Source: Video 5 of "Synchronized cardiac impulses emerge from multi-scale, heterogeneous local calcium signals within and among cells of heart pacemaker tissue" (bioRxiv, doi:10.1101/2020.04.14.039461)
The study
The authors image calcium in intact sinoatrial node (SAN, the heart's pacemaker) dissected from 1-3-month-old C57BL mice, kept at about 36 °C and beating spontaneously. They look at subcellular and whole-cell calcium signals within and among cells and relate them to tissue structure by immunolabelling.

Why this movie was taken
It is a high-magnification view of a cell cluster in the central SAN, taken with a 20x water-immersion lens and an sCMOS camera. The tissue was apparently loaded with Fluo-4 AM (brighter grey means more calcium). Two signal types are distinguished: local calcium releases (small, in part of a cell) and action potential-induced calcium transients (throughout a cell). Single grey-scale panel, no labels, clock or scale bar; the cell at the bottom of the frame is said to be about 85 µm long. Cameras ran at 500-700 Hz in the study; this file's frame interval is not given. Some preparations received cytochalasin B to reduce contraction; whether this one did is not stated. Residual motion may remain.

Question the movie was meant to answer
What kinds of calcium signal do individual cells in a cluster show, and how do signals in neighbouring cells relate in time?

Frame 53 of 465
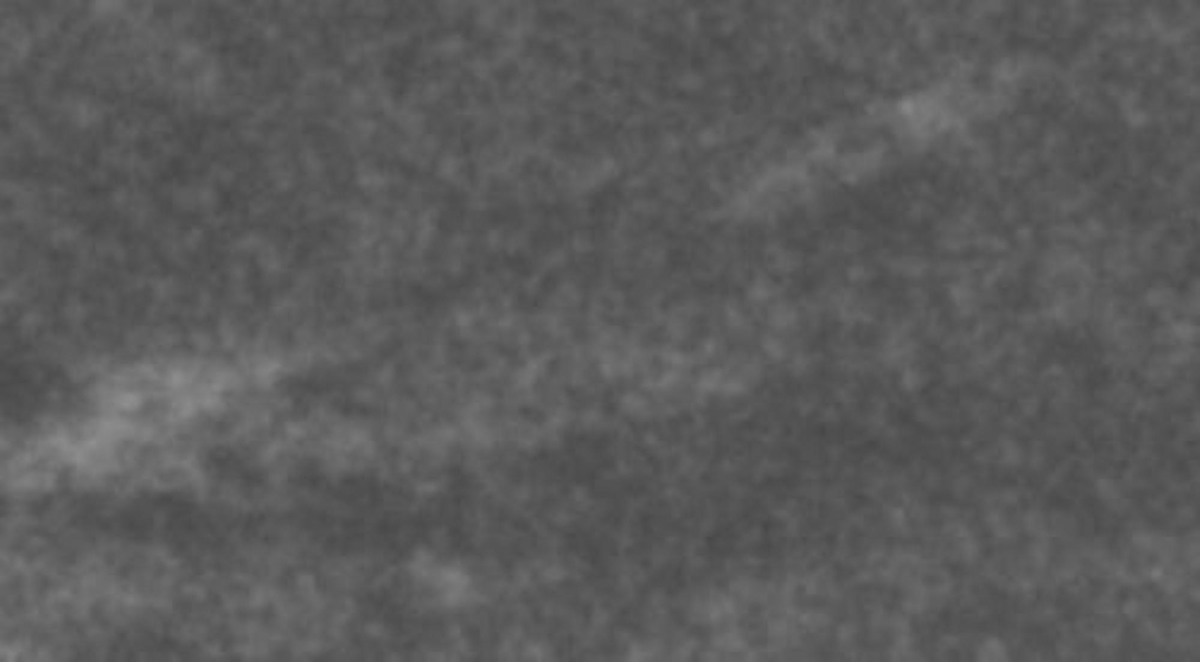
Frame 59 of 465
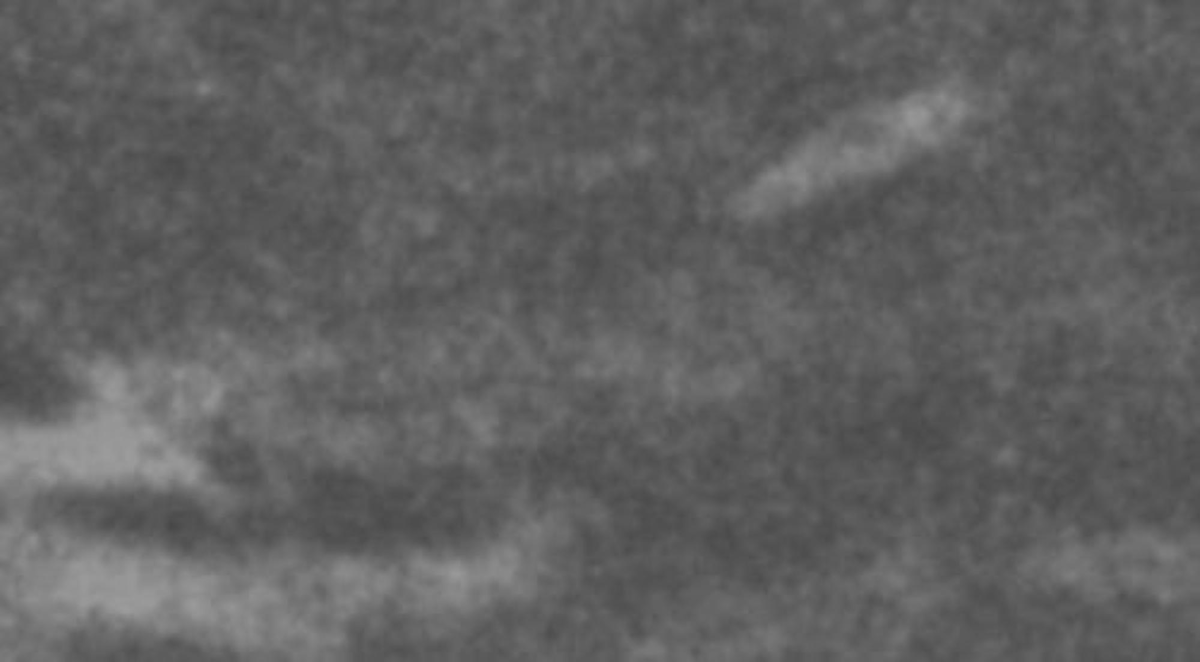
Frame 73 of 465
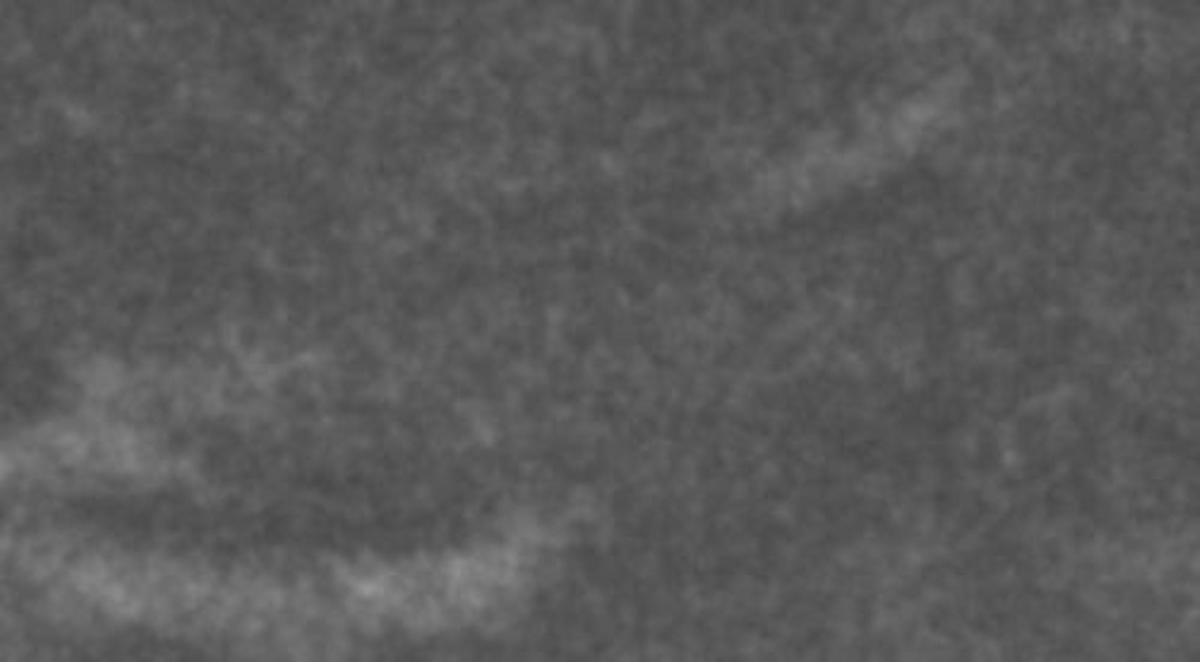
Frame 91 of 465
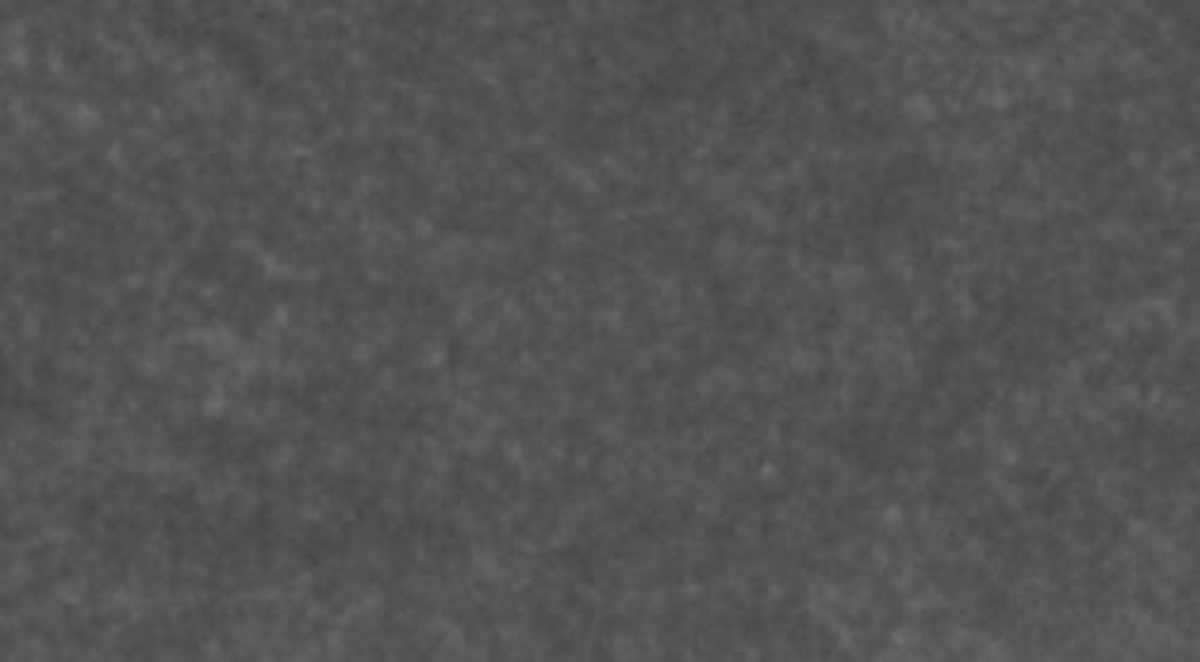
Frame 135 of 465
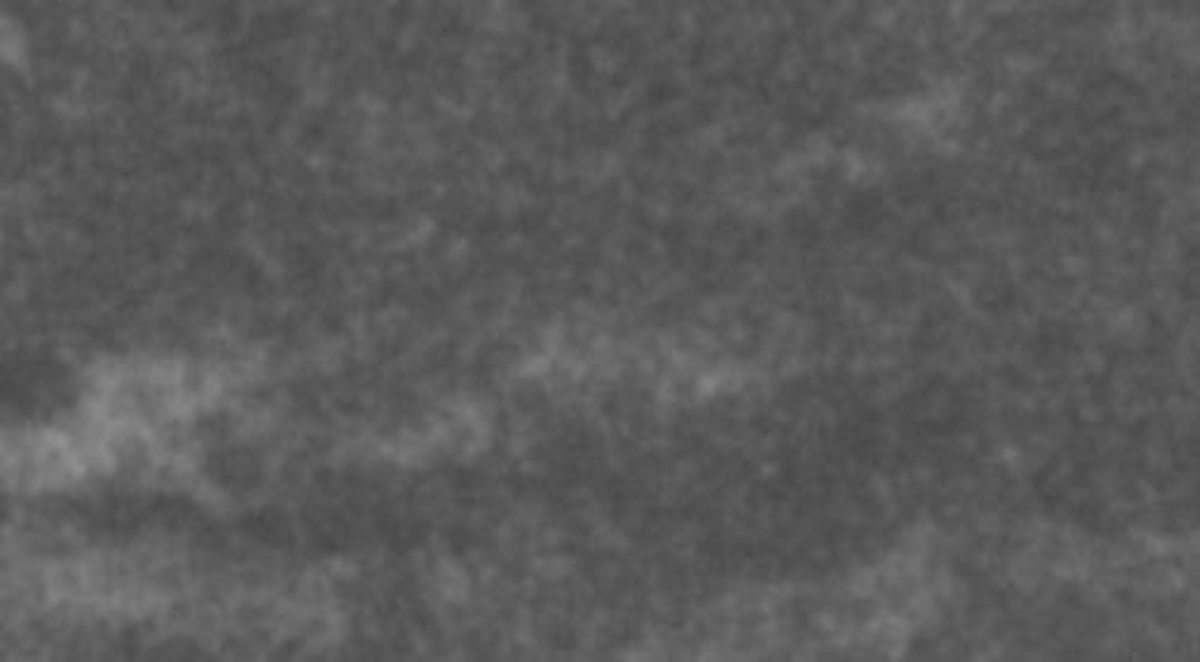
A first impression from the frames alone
Cells that release early are mostly not the cells that fire abruptly. In all five cycles the mid-cluster and lower-right cells brighten locally 20-30 frames ahead (40, 120-133, 213, 305, 385) without a resolved cell-wide transient. The lower-left and upper-right cells rise abruptly with little or no local release of their own. Known work describes coupled calcium and membrane clocks within single cells; here the two signals look largely divided between neighbours. That would suit subthreshold signalling cells feeding excitable ones, though the order in time does not show causation.

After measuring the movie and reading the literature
Early-release heart pacemaker cell also lights up whole
In this patch of mouse heart pacemaker tissue some cells release calcium before their neighbours fire, as the authors report, but one such cell lit up along most of its length together with its neighbours on one beat of five, the beat when it had hardly released early, so the two roles are not fixed for that cell; the authors' own example cell stays undecided.

What cannot be tested comes first: the file has no voltage, no store signal and no optical sections, so whether a cell fires, and why its calcium rise is blunted, is inference. The paper's own example, the mid-cluster cell, also stays undecided.

The first reader saw some cells brighten before others flash and proposed that release and firing are divided between neighbours. That is the source paper's own claim for this movie (Fig 6, Video 5 legend).

The order in time holds. In five of five beats the mid-cluster region starts rising 23-32 frames ahead (roughly 55-75 ms, if the 83-90-frame beat matches the ~200 ms of Fig 6D; inference), and the upper-right and right-edge cells stay flat until an abrupt rise. The lower-left cell is less pure: its tip releases early in two beats.

The division fails for one cell. In the lower-right cell, 8, 1, 1, 11 and 13 of 15 tiles rise with the neighbours in beats 1-5. In beats 2 and 3, after widespread early release, almost nothing follows; in beat 5, with almost no early release, it lights up along most of its length. Four tiles along its right half or edge never rise with the beat. The M2 strip and hub, whose cell borders are unresolved, show the same inverse relation.

Constant glow from neighbours cannot explain this: firing cells vary by 3-12% against 76% in the lower-right cell, and calcium after the beat is lower following early release in 14 of 14 tiles. Dropping any one beat keeps the result. Late waves are unlikely, since 87% of quiet tile-cycles rise within three frames of the beat. A store or release channel just used and not yet recovered would fit, and would be ordinary heart-cell physiology.

Evidence goes the other way too. The mid-cluster core's rise vanishes when the dim band above it is subtracted; 15 of its 24 tiles release early on every beat and cannot be tested; the flank effect weakens to 3 of 5 tiles without beat 3. Ten of 112 early-release tiles never rise with the beat, five of them just below the mid-cluster region. Release-only sites may well exist.

Videos 4 and 6 repeat the tile-level relation (252/324 and 425/500 tiles), not the switching of a whole cell. Fig 6D has double-humped local traces like those in Fig 5D, a cell the authors call firing. The nearest tissue study opened, PMC7641277, reports non-firing cells but, in the passages read, no such switching. The journal version could not be read. Voltage imaging over many beats would decide it.

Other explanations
1) Fixed division of labour (paper and first reader). For: mid-cluster core net step about 0 in 3 beats and negative in 2; 10 of 112 early-release tiles never step, 9 of them at the mid-cluster lower edge or along the lower-right cell's right half/edge. Against: lower-right 13/15 tiles locked on beat 5. About 15-20% for lower-right, 45% for mid-cluster.
2) Overlapping or out-of-focus firing cell. For: dim band; background steps of 1-4. Against for lower-right: 14/14 tiles show lower post-beat calcium after early release, which constant glow cannot give. About 10% for lower-right; plausible for much of the mid-cluster step (excluding the top rows, 5/5 flank tiles still show the effect, a check, but that is only 5 tiles).
3) Release waves arriving later on some beats. Against: 87% of quiet tile-cycles rise within 3 frames of the beat (chance about 26%; 47% after early release). About 5-10%.
4) Motion: not formally excluded; signals follow cell outlines and decay like calcium. About 3%.

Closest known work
Nearest: the source preprint 10.1101/2020.04.14.039461 (opened): same cells, same claim; left as new is only the beat-to-beat switch in one lower-right cell and the inverse relation between early release and the beat-locked rise. Journal version PMC9665107: could not be read, so novelty against it is unchecked.
PMC7641277 (opened): non-firing cells in intact mouse SAN with localised calcium activity and waves, rare in wild type without drug; there they slow neighbours. No beat-by-beat switch in passages read.
PMC9780451 (opened): model of dormant calcium oscillators pacing an excitable cell; assumes non-firing cells.
PMC8259512 (opened): isolated myocytes, firing or subthreshold.
PMC3695077 (opened): in isolated cells the AP depletes the store and interrupts LCRs; opposite order.
PMC10150214 (opened): review.
PMC5796647 (abstract only): release refractoriness and late sparks in ventricular cells, so the inferred mechanism is ordinary cardiac physiology.

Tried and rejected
Raw mid-cluster step as proof of firing: rejected, because of the core's weak step and the dim band. One-beat dependence: dropping any beat, including beat 5, keeps the lower-right, M2 and hub effect; the mid-cluster effect falls to 3/5 tiles without beat 3 and 3/4 without beat 5. Additive glow: rejected for lower-right, M2 and hub. Search for release-only tiles: 10/112 (Video 5), 21/270 (Video 4), 38/267 (Video 6) never exceed 4 SD, so release-only sites are not excluded. Across Video 5, 160 of 445 early-release tile-cycles step above 3 SD, so most do not.

